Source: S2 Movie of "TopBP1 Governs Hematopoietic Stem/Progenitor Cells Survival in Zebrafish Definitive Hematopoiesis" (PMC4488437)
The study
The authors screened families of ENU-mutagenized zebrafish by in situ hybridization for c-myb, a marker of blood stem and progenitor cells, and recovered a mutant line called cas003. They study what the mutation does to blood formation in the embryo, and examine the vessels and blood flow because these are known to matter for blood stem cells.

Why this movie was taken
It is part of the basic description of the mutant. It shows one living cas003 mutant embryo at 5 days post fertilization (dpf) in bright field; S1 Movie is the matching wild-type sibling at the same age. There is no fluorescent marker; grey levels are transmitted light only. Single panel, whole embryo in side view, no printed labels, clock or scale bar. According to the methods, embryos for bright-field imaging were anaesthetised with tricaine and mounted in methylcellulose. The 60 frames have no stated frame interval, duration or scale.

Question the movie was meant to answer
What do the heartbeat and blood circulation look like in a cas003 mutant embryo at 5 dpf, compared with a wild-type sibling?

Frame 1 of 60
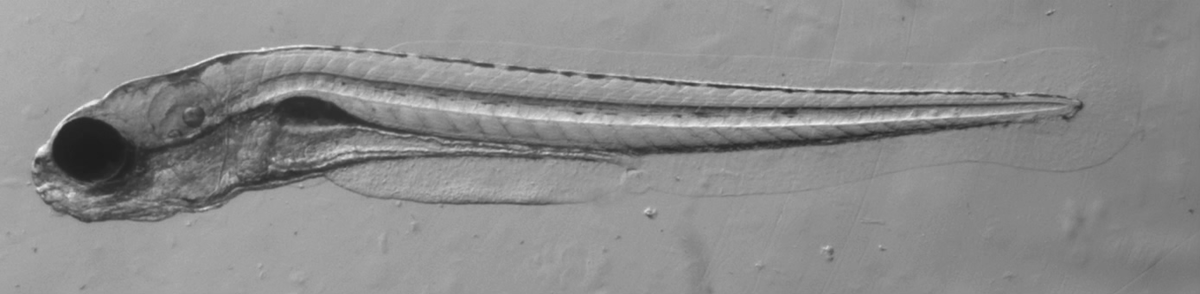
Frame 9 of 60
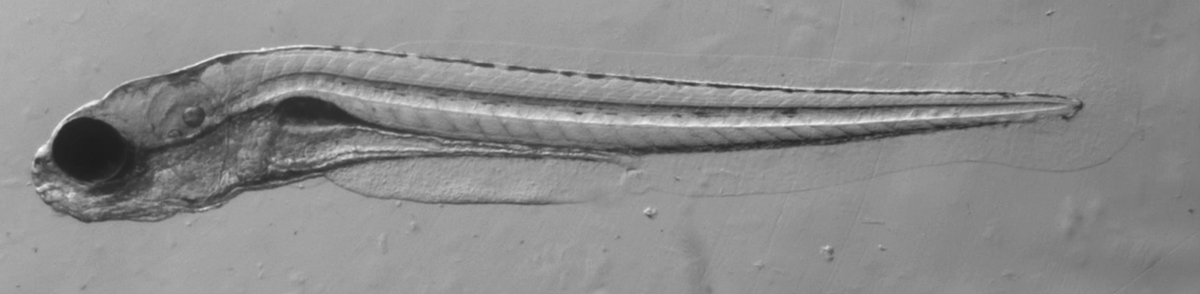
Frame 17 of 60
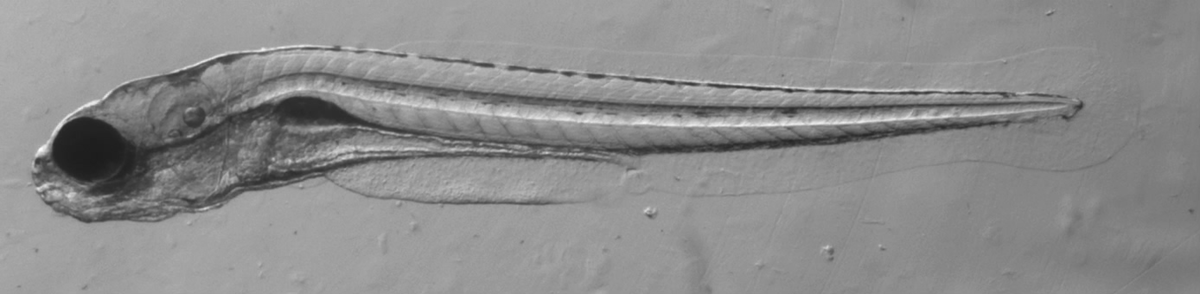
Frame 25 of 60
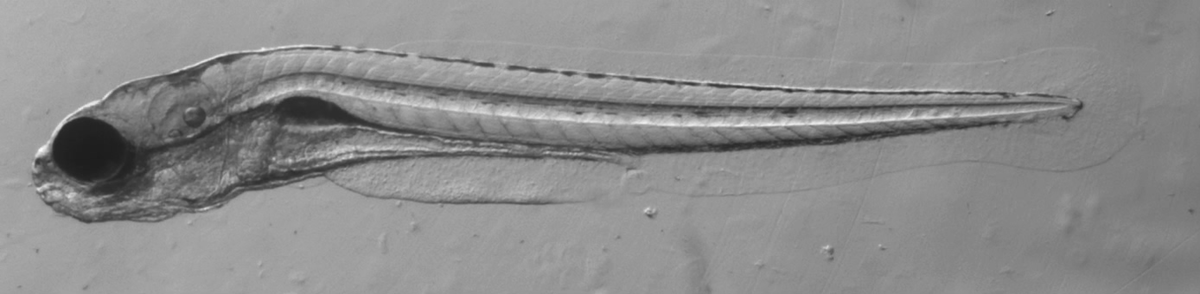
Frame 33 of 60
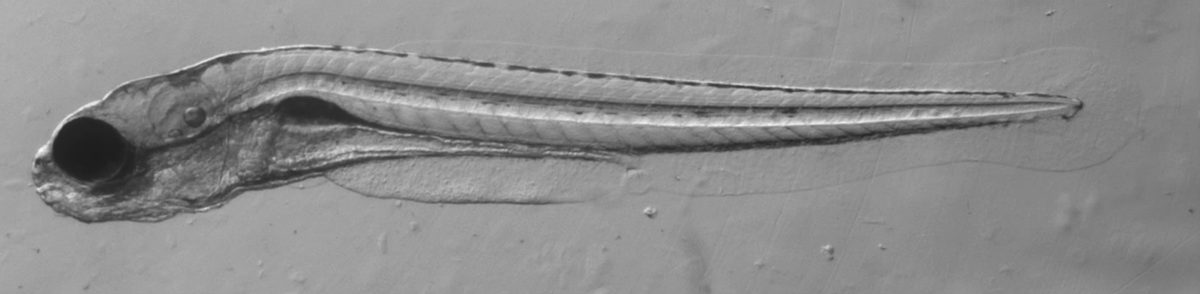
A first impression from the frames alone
Each heartbeat moves aortic blood several times less far than in the sibling, a comparison that needs no frame interval. My notes compared speeds per frame, which is valid only if both movies share a frame interval. Distance per beat removes that condition. The mutant covers about 0.6% of body length per frame with a cycle of about 2.3 frames, so about 1.4% per beat. The sibling covers 3-4% per frame with a cycle of about 2 frames, so 6-8% per beat. The four- to six-fold gap would point to a smaller stroke, a wider vessel or more shunting, rather than a slower camera or beat. Deeper tricaine is still a rival, since it can lower stroke volume with little change in rate (PMC1955438). Both cycles lie near the sampling limit, so an aliased beat in either movie, or mislinked fast cells in the sibling, would change the figure. One animal of each kind.

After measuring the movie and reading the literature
Mutant's tail blood moves less per heartbeat
In the one mutant fish larva filmed, each heartbeat pushes blood along the tail artery several times less far (about seven times in mid-tail) than in its one filmed normal sibling, although the paper calls the two circulations comparable.

The paper uses these two movies, one mutant and one sibling, to argue that a topbp1 mutant loses blood stem cells despite comparable heartbeat and circulation. No frame interval is given, no second mutant was filmed and stroke volume cannot be traced, so cause is untested. What can be tested is the reader's claim that blood in the mutant's tail aorta travels less far per heartbeat. It holds, most securely in mid-tail.

In the mutant, cells run tailward as clean diagonal streaks at 6.2 pixels per frame, in 59 of 59 frame pairs. In the sibling the vessel shows only long blurred streaks. Pooled correlation gives about 50 pixels per frame in mid-tail, well above shuffled frames. Only 11 of 63 single pairs pass on their own there, but all 11 move more than 14 pixels tailward. Speeding up and blurring the mutant returned known speeds with a small upward bias. Near the tail tip the pooled figure of 30 pixels is weak: 4 pairs pass and 2 point backwards.

The heart region oscillates once per 2.26 frames in the mutant and about once per 2 in the sibling. Blood thus advances about 14 pixels per beat in the mutant and about 100 in the sibling's mid-tail, a seven-fold gap; the weaker distal estimate is four-fold. An alias in the mutant would widen the gap. An alias in the sibling alone would leave about 2.5-fold in mid-tail, 1.4-fold distally.

The aorta is not wider and trunk flow also looks slow, though the sibling's trunk value barely clears its shuffle level. Against a simple weak heart, the heart-region oscillation is only 1.4 times smaller, 2.4 after contrast correction; my earlier three-fold figure was a scaling error. A smaller stroke is favoured, shunting is not excluded.

Tricaine at 0.03% is a serious rival, since it lowers stroke volume with little change in rate. The filmed mutant also has an uninflated swim bladder and smaller eye, unlike the mutant in Fig 1A', so it may be a sick or delayed individual. Stem cells fall from 3-4 dpf, before this movie. S1 and S4 Figs show normal vessel anatomy, not flow.

This is a real discrepancy with the paper's statement, in one animal, of a familiar kind. Several genotyped siblings filmed above 100 frames per second at matched tricaine, from 2 to 5 dpf, would decide whether the mutation is responsible.

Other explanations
1. Different frame interval alone: rejected unless the sibling's beat is aliased, since distance per beat removes the interval. About 5%.
2. Sibling beat aliased (1.5 cycles/frame): gap falls to 2.4-2.5 fold mid-tail, 1.4 distal. Against: sibling aortic texture is elongated within frames, implying long exposure that should smear so fast a beat, yet its heart oscillation is the stronger one. Not excluded, about 10%.
3. Mislinked cells in the sibling: against, shuffle, speed-up control, most off-vessel lines, and 17 of 18 above-threshold mid-tail pair links (overlapping regions) moving over 14 px tailward. For: few pairs pass; distal tail fails pair by pair. About 7% for mid-tail.
4. Wider aorta: against, the moving band is not wider, resolution about 1 px. Under 5%.
5. Shunting away from the tail: weakly against, trunk aorta also slow; for, heart oscillation is reduced less than flow. Head flow not measured. About 15%.
6. Deeper or longer tricaine: 0.03% was used; tricaine lowers stroke volume with little rate change in PMC1955438. Against: the peak velocity fall there was 40% at 500 uM, smaller than here. A leading unexcluded cause.
7. Poor condition or delay: uninflated swim bladder and smaller eye in the movie mutant (about 62 against 78 px high, crude threshold); Fig 1A' mutant has an inflated bladder.
8. Anaemia: ae1-globin falls, but thinner blood should not slow cells; unlikely.

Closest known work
Nearest opened: PMC1955438 (opened): laser-scanning velocimetry of the zebrafish dorsal aorta. Same: aortic velocity and stroke volume fall with little change in heart rate. Differs: tricaine in embryos at 2 dpf, not a mutant at 5 dpf, and a smaller fall. What is left as new: only that the single cas003 larva filmed shows such a state, against the paper's statement.
PMC4488437 (opened, source): same movies; says circulation is comparable.
PMC7946990 (opened in part): aortic linear velocity raised in gucy1a1 mutants, 120 fps, larvae about 3 dpf, n = 10-12. Same kind of measurement, opposite direction, different gene.
PMC12609008 (abstract opening only, chd8): p53-dependent stem cell loss in the tail niche; no flow in the part seen.
PMC13611658 (abstract opening only, aip): uninflated swim bladder with stress hematopoiesis; no flow in the part seen.
Searches 17 and 23 returned no other zebrafish topbp1 paper.

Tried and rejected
Beat-locked modulation of mutant cell speed: no significant peak at 0.443, so the clock rests on the heart region alone. Resolving the alias from heart phase maps: too fragmentary. Linking sibling cells over 2-4 frames: no reliable peak. Pair-by-pair speed in the sibling's distal aorta: 4 of 63 pass, 2 backwards. My own first 3-fold heart amplitude gap: withdrawn, Nyquist scaling error, now 1.4 raw. Sibling distal vein (x 825-1000): unstable bootstrap. Sibling aortic width beyond x 750: contaminated by neighbouring signal.

